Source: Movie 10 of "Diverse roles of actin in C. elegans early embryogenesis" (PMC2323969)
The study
The authors use RNAi and live imaging in early C. elegans embryos to ask which processes need actin, how filamentous actin (F-actin) is organised at the cell cortex, and how polarity proteins and actin regulators affect it.

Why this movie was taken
It is one of a set in which a single gene is depleted in the same marker strain, for comparison with an untreated embryo. Here the gene is cdc-42, which encodes a small GTPase that binds the polarity protein PAR-6; the depletion is partial, because severe loss causes sterility. The embryo expresses GFP::MOE (green), GFP fused to the F-actin-binding domain of Drosophila Moesin, so brighter green means more F-actin. Single panel, spinning-disk confocal. According to the methods, each image is a maximum projection of 7 planes, 1 µm apart, at the cortex, taken every 10 s at 25°C, 30–36 h after RNAi injection. No clock or scale bar is visible in the sample frames.

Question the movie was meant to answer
When CDC-42 is reduced, how is F-actin arranged and distributed at the cortex over time during early embryogenesis?

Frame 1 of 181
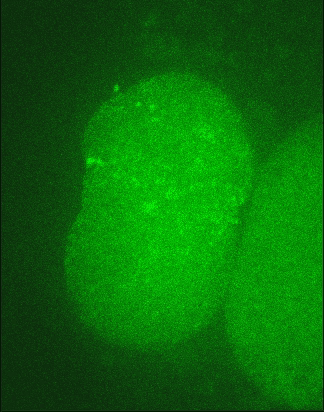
The one-cell *C. elegans* embryo carries a thin actomyosin cortex beneath its plasma membrane. In normal embryos this cortex contracts everywhere at first. A cue from the sperm centrosome then relaxes the future posterior, and cortical flow carries F-actin, myosin and the PAR-3/PAR-6/PKC-3 complex toward the anterior. CDC-42 binds PAR-6 and helps keep that complex active and confined there, and later it helps maintain the anterior actin cap. Partial depletion therefore asks whether F-actin can still become asymmetric, and whether it stays so.

This embryo appears to be a single cell, with no complete boundary dividing it, and its cortex is already contracting. GFP::MOE marks scattered F-actin patches across the upper half and middle, a short dense streak where the surface probably folds inward, and a shallow indentation of the flank just below it. The lower end is rounder, smoother and almost free of patches. This fits ruffling or early pseudocleavage, with the smooth end probably posterior, so some asymmetry may have formed despite the depletion. One frame cannot show flow or confirm the axis. The patches stand out only weakly from a haze that is probably unbound cytoplasmic probe. The neighbouring embryo shows no comparable patches.

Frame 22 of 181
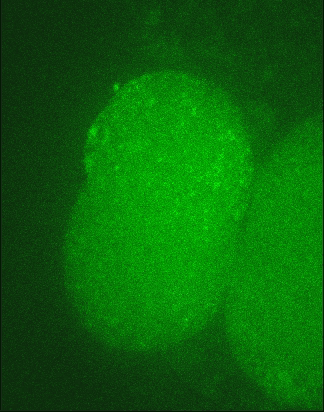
The one-cell embryo keeps remodelling its cortex over about 3.5 minutes without dividing, and its F-actin domain shifts toward the presumed anterior. The patches do not persist: the flank streak is gone within 40 s, a coarse group brightens near mid-cell and then disperses, and later patches collect along both anterior flanks. This fits repeated local assembly, contraction and disassembly of actomyosin, probably driven by RHO-1, which can continue when CDC-42 is low.

The rear edge of the patchy domain moves from about half to about 45% of cell length, and the flank indentation moves forward from mid-length to about 40%. That is the direction anterior flow would give, although patches turn over too fast to follow one by one. Only a few small puncta reach the opposite end. Partial depletion has therefore not abolished asymmetry, although the patches look sparse. A small F-actin ring now lies on the anterior flank, perhaps a ruffle seen end-on. The indentation does not deepen, so it is probably a weak pseudocleavage rather than cytokinesis; in this study's untreated embryo, pseudocleavage folds both flanks much more deeply.

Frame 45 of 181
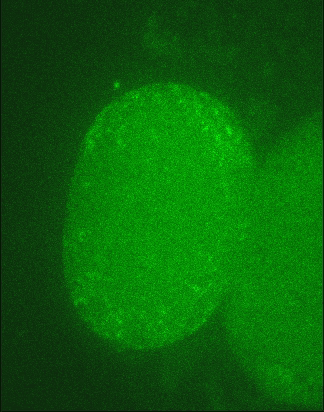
The one-cell embryo relaxes its pseudocleavage and its F-actin withdraws into a smaller anterior domain, while a second, weaker population appears at the posterior pole. Over less than 4 minutes the flank indentation flattens, largely in the first half, and the cell becomes a smooth oval. This supports the pseudocleavage reading, since a cytokinetic furrow would have deepened; local actomyosin tension has probably dropped. The small F-actin ring disappears early, as a transient ruffle would.

F-actin patches gather on both anterior shoulders while mid-cell becomes sparser, and the rear edge of the patchy domain retreats to roughly the anterior third. In this study's untreated embryo the corresponding edge stays near half the cell length. CDC-42 depletion is also known to shift the PKC-3 boundary forward and shrink the anterior domain (PMC5563072), so a smaller actin domain may follow a smaller PAR domain, although no PAR protein is marked here. Puncta multiply at the posterior pole, which was nearly bare. The untreated embryo gains similar polar puncta after its pseudocleavage, so they are probably normal cell-cycle actin rather than failed confinement.

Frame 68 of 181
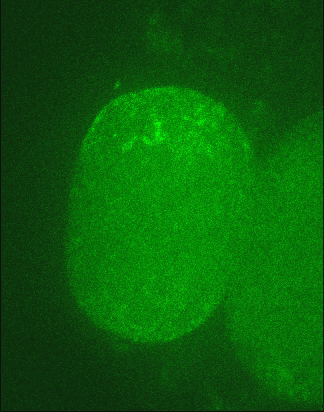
The one-cell embryo holds its F-actin in a small anterior cap while the posterior surface facing the viewer loses its puncta. The cap's surface comes into view within a single 10 s step, when coarse clusters, short cables and posterior spots all appear together. That is too abrupt and widespread for assembly, so the imaged depth probably shifted toward the cortex, and the clusters cannot be counted as newly formed. Over the next minute or two the posterior surface spots fade to almost nothing, but a granular F-actin rim persists around the posterior pole at roughly two-thirds of its earlier peak. Posterior actin has therefore thinned rather than cleared.

The cap occupies about the anterior third of the cell and barely moves, so local retention or turnover probably matters more than flow now. A focus at its rear edge holds its position for at least 2.5 minutes, while cables around it change shape. It may be a stable contractile node or actin beneath a polar body. Residual CDC-42 evidently permits a cap, but a smaller and sparser one than in this study's untreated embryo, where dense patches fill the whole anterior half. No furrow has formed.

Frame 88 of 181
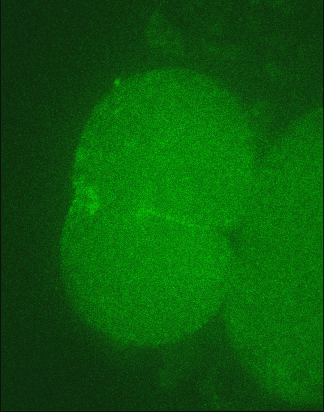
The one-cell embryo clears its anterior F-actin cap, moves some of it into the division plane, and divides. The cap's surface patches vanish in one 10 s step, so the viewing depth probably shifted again, and the fate of the rear focus is unknown. At the cell edge the clearing is slower. The posterior rim fades within about 50 s, and most of the anterior rim within about a minute. The patches left on the flank away from the neighbour shift steadily backward, covering about a fifth of the cell length in 70–80 s, and end beside the new furrow. This fits cortical flow toward the equator, which is known at anaphase.

That flank begins to furrow at about 13 min and deepens sharply within 30 s, presumably driven by RHO-1 and myosin, with the transported F-actin gathered on its anterior side. From the opposite side an F-actin-rich edge then advances inward, leaving a thin line between the daughters; closure is therefore lopsided and not yet complete. The outer indentation becomes shallower, probably as the daughters press together.

Cytokinesis thus proceeds with reduced CDC-42. The plane lies behind the cell's middle, giving a larger presumed anterior daughter, AB (about 57% of the projected area), close to the roughly 59% in the untreated embryo and the usual 60% (PMC7972452).

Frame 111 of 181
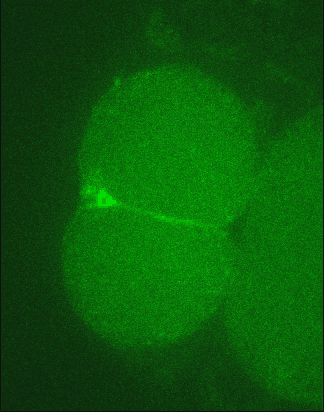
The embryo finishes dividing into AB and P1, and its F-actin becomes concentrated at the division site. The edge advancing from the neighbour's side reaches the outer-flank cluster within about 80 s, so a continuous F-actin line now separates the daughters. Such one-sided closure is also known in normal embryos, so it need not be a CDC-42 defect.

The flank cluster gathers from loose fragments into a dense wedge and brightens over the next two minutes. It is probably the collapsing contractile ring and midbody region, where F-actin is drawn together and perhaps newly assembled. Its darker centre could be a small remaining opening, but pixelation there makes this uncertain, and abscission cannot be judged. The contact line also strengthens and, after bowing slightly toward P1, straightens, as tension or pressure rebalances between daughters.

P1 briefly shows F-actin patches on its neighbour-facing flank, gone within 40 s. Otherwise both free cortices stay nearly bare, so no cap has re-formed in AB. Reduced CDC-42 has thus not prevented ring closure.

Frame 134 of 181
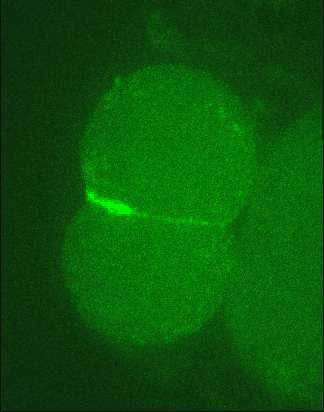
AB and P1 build up F-actin into a dense band along the outer part of their shared boundary. The wedge on the outer flank first reaches the surface by loose strands along both cells, fills into a solid block within about 80 s, then lengthens into a smooth bar covering roughly the outer third of the contact. Relative to the cytoplasm, its F-actin signal at least doubles, so the cells are recruiting or assembling actin there and not only compacting what the ring left. The bar may have started as ring and midbody material, or as the cap patches swept to this flank, and then grown as cortical actin of the new cell cycle. Its inner tip also advances, so the daughters may be zipping together; abscission still cannot be judged. Loose puncta on AB's side of the bar come and go.

The rest of the contact stays thin and patchy, so this enrichment is local. In this study's untreated embryo F-actin also builds up at the AB–P1 contact, but along its whole length. AB also rebuilds far less cortical F-actin here than in that embryo at the matching stage. A few F-actin puncta appear late on AB's neighbour-facing shoulder and may begin a new cortical cycle, but neither daughter has formed a cap or furrow.

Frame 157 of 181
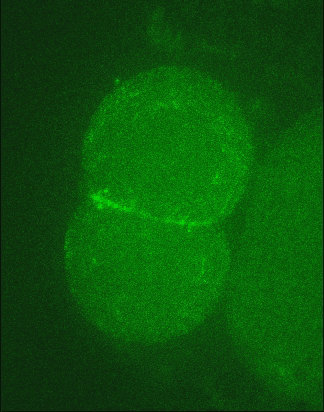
AB and P1 dismantle the outer F-actin band and rebuild F-actin modestly across their cortices, as expected when a new cell cycle restarts contractility. The band holds for roughly the first minute, loses about half its signal within two to three minutes, and becomes a thin, frayed streak. Its actin is probably disassembling, and some may be recycled. Meanwhile the thin inner contact strengthens, mostly toward the neighbour, where short F-actin spurs come and go on both sides. The two ends thus become more alike, so the contact is maturing into an ordinary cell boundary.

Small F-actin patches appear around AB's shoulders and flanks and along P1's neighbour-facing flank, changing position within 40 s. This supports the new cortical cycle suggested earlier. The two cells carry nearly equal patch densities for most of this time, and only at the end does AB carry clearly more. In this study's untreated embryo, AB's cortex instead fills with coarse patches, two to three times as dense as P1's, several minutes before AB divides. Low CDC-42 may therefore weaken the AB–P1 difference in cortical actin, although one embryo of each kind is thin evidence. No dense cap or furrow has formed.

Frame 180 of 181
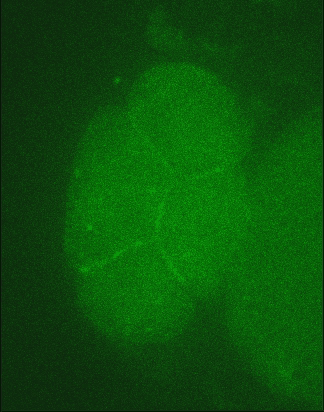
AB and then P1 divide within about 4 minutes, producing a four-cell embryo. AB's fine F-actin patches largely vanish within 40 s, as the cap did before first cleavage, and its outer anterior flank flattens, then furrows. F-actin at this furrow stays faint apart from a brief concentration at its tip, perhaps because the imaged planes miss most of the ring.

As AB divides, its daughters skew and the AB–P1 contact, briefly strongest toward the neighbour, bends into an S. Spindle elongation inside the eggshell probably forces this rearrangement. P1 indents about 1–1.5 minutes after AB, so they divide asynchronously and AB goes first. That supports the assumed axis and suggests residual CDC-42 preserves some polarity. The delay is shorter than the roughly 3 minutes in this study's untreated embryo. Measured from the first cleavage, AB divides on a similar schedule in both, so P1 seems to be the early one here.

Thin F-actin boundaries then outline a diamond: ABa anterior, P2 posterior, and probably ABp and EMS meeting between them. In normal embryos the ABp–P2 contact permits Notch signalling. The boundaries vary in brightness from one frame to the next without a steady trend. The layout matches the untreated embryo's, so partial depletion left division and gross arrangement intact.

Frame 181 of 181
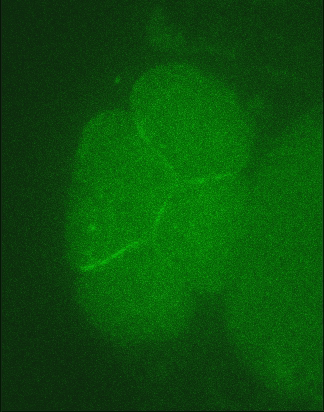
The four-cell embryo probably changes little in these last 10 s; the view seems to have moved to a different depth. F-actin at several cell contacts looks sharper at once, the clefts beside ABa look deeper, and the P2 end loses its faint puncta, all too abruptly for coordinated assembly or cell movement.

The clearest F-actin line joins P2 to the flank cell away from the neighbouring embryo. That cell is probably ABp, since AB's furrow entered from this flank, so this would be the ABp–P2 contact. The presumed EMS–P2 boundary, the newest, drops from view; furrow regression is possible but unlikely so quickly.

The free cortices carry almost no F-actin patches. Across the movie, partial CDC-42 depletion permits a transient anterior cap, asynchronous divisions and actin-lined contacts. The cap is smaller and sparser than in this study's untreated embryo, and the AB–P1 delay is shorter.

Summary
The embryo's cortex is an actomyosin layer that contracts, polarises and cleaves the cell, then rebuilds each cell cycle. CDC-42 normally supports PAR-6 and the anterior actin cap. With CDC-42 partly depleted, the one-cell embryo begins with patchy, anterior-biased F-actin and a shallow indentation, probably a pseudocleavage (0–3.5 min). The indentation relaxes by about 7 min as the patches withdraw toward the anterior third and puncta appear at the posterior pole. A small cap persists to about 11 min, while posterior actin thins. Both clear within about a minute; remnants on one flank shift backward to the furrow, which appears at about 13 min. One-sided furrowing then produces AB and P1, joined by a continuous F-actin line before 18 min. F-actin at the outer flank grows into a dense band (about 22 min) and frays by 26 min, while fine patches return sparsely. AB divides, then P1 1–1.5 min later, leaving four cells with actin-lined contacts by 30 min.

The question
With reduced CDC-42, cortical F-actin is patchy and changes with the cell cycle, but still becomes asymmetric. Frame 1 shows anterior-biased patches, frame 45 puncta at both poles, and frame 68 a cap over about the anterior third with a thin granular posterior rim. The cap is gone before frame 80. F-actin then concentrates at the division site (frames 111–134), returns as fine patches (157), and finally marks cell contacts (181). In this study's untreated embryo the pseudocleavage is deeper, the cap fills the anterior half and is denser, and AB's cortex later fills with patches that are sparse here; posterior puncta occur in both. In its par-6(RNAi) embryo patches spread along the whole cell without a cap, so this depletion is milder or different. These are single embryos, depletion strength is unknown, and changes of depth near frames 51 and 69 affect how much of the cap is seen.

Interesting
1. The rear edge of the F-actin domain retreats from about half to about a third of cell length, whereas in the untreated embryo it holds near half. CDC-42 depletion is known to move the PKC-3 boundary forward (PMC5563072), so the actin cap may follow a smaller PAR domain. I am fairly sure of the difference between these two embryos, less of the cause. Imaging GFP::MOE with labelled PAR-6 and PAR-2 in both conditions would test whether the boundaries move together.

2. F-actin at the outer flank after first cleavage at least doubles between about 18 and 22 min before fraying, so it is not simply a slowly disassembling ring. The untreated embryo spreads such F-actin along the whole contact. The growth is clear, its identity uncertain: ring and midbody remnant, or new-cycle cortical actin drawn to one place. Labelled myosin and midbody markers, full-depth stacks and photobleaching would help.

3. AB is nearly its normal share of the embryo (about 57% of projected area against about 59%), yet P1 follows AB by 1–1.5 min and not by about 3 min. Cycle timing might be more sensitive to CDC-42 than spindle positioning. My confidence is low, with one embryo of each and furrows as the clock. Timing anaphase with labelled histone and measuring volumes across graded depletions would test it.

